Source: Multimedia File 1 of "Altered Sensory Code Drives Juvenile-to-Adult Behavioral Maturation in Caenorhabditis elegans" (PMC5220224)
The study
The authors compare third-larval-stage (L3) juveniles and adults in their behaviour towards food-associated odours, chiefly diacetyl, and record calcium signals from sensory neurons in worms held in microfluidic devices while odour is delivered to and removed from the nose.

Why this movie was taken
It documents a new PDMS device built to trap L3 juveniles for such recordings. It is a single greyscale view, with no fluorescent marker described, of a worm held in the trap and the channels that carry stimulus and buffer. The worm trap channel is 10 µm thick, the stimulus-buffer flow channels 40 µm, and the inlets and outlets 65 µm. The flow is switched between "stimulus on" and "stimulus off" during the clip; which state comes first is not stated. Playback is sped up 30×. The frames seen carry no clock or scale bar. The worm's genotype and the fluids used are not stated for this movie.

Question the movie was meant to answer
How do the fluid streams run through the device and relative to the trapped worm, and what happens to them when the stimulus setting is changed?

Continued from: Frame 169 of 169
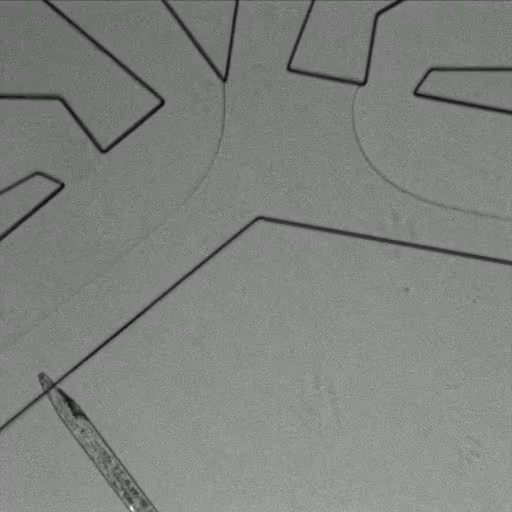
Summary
The trap confines a worm, presumably an L3 held nose-first, so that its amphid sensory endings lie in flowing liquid. Fluid streams run side by side with little mixing, and their relative flows decide which one bathes the nose. Through frame 70, the worm-side central stream covers the nose, while the boundary passes into the opposite arm. The boundary is lost in frame 71 and by frame 72 lies in the worm's arm, so the opposite central stream covers the nose. A second boundary is first detectable in the opposite arm at frame 74 and clear by frame 86, where the opposite side stream meets the central one. That side flow probably drove the switch. Both boundaries then hold to frame 169. The worm therefore probably met one chemical step between two steady exposures. Its tissues were motionless before the step. Within several frames of it they began a slow creep toward the nose that reached almost half a body width by the end, while the exposed tip darkened, became rounder and drew back slightly. No real-time clock is shown, and calcium activity is not visible.

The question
Largely answered for one direction. The streams flow side by side and divide between the two arms. Frames 1 to 70 show the first state; frame 71 shows the transition; frames 72 to 169 show the second state, with the second boundary building up from frame 74. Changing the setting thus swaps the fluid at the nose within two frames, without visibly bending the exposed tip, but it is followed by slow internal movement of the worm. If the side streams are buffer, the single boundary at first and the paired boundaries later fit "stimulus off" followed by "on", but the frames do not identify the fluids. The clip includes no return switch and no measure of concentration, so the exact rise time at the nose and reversibility remain open.

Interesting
1. The streams differ enough optically to show a boundary. Dilute odour alone would probably be too faint, so a dye or another solute may differ too. From other work, ASH senses high osmolarity, so an osmotic difference could add a non-odour response. Confidence: moderate for the solute, low for any neural effect. Test: measure osmolarity and image ASH and AWA with odourless, dye-only and matched fluids.

2. The worm's tissues slide toward a nose that does not advance, shortening the distance from nose to probable grinder by about 13%. The creep begins just after the switch and continues to the end. Muscle contraction could cause it, since sedated worms in similar traps can still move when stimulated (PMC9958070). A pressure difference along the trap is another possibility. So is water loss, since worms shrink by about 15% on 400 mM sorbitol (PMC12633729). Such movement could carry neurons out of a fixed measuring region. Confidence: high for the movement, moderate for its link to the switch, low for cause. Test: repeat switches both ways with odourless, osmotically matched fluids, image muscle calcium with and without a paralytic, and measure pressure at the trap.

3. A dark midline spot almost four body widths behind the tip is probably the grinder of the pharynx, with coarser granules, probably intestine, behind it. This supports the nose-first reading. The spot shows no frame-to-frame jitter before the switch, so the worm was probably not pumping. Confidence: moderate. Test: image the pharynx at higher magnification and speed, with amphid and pharyngeal markers.

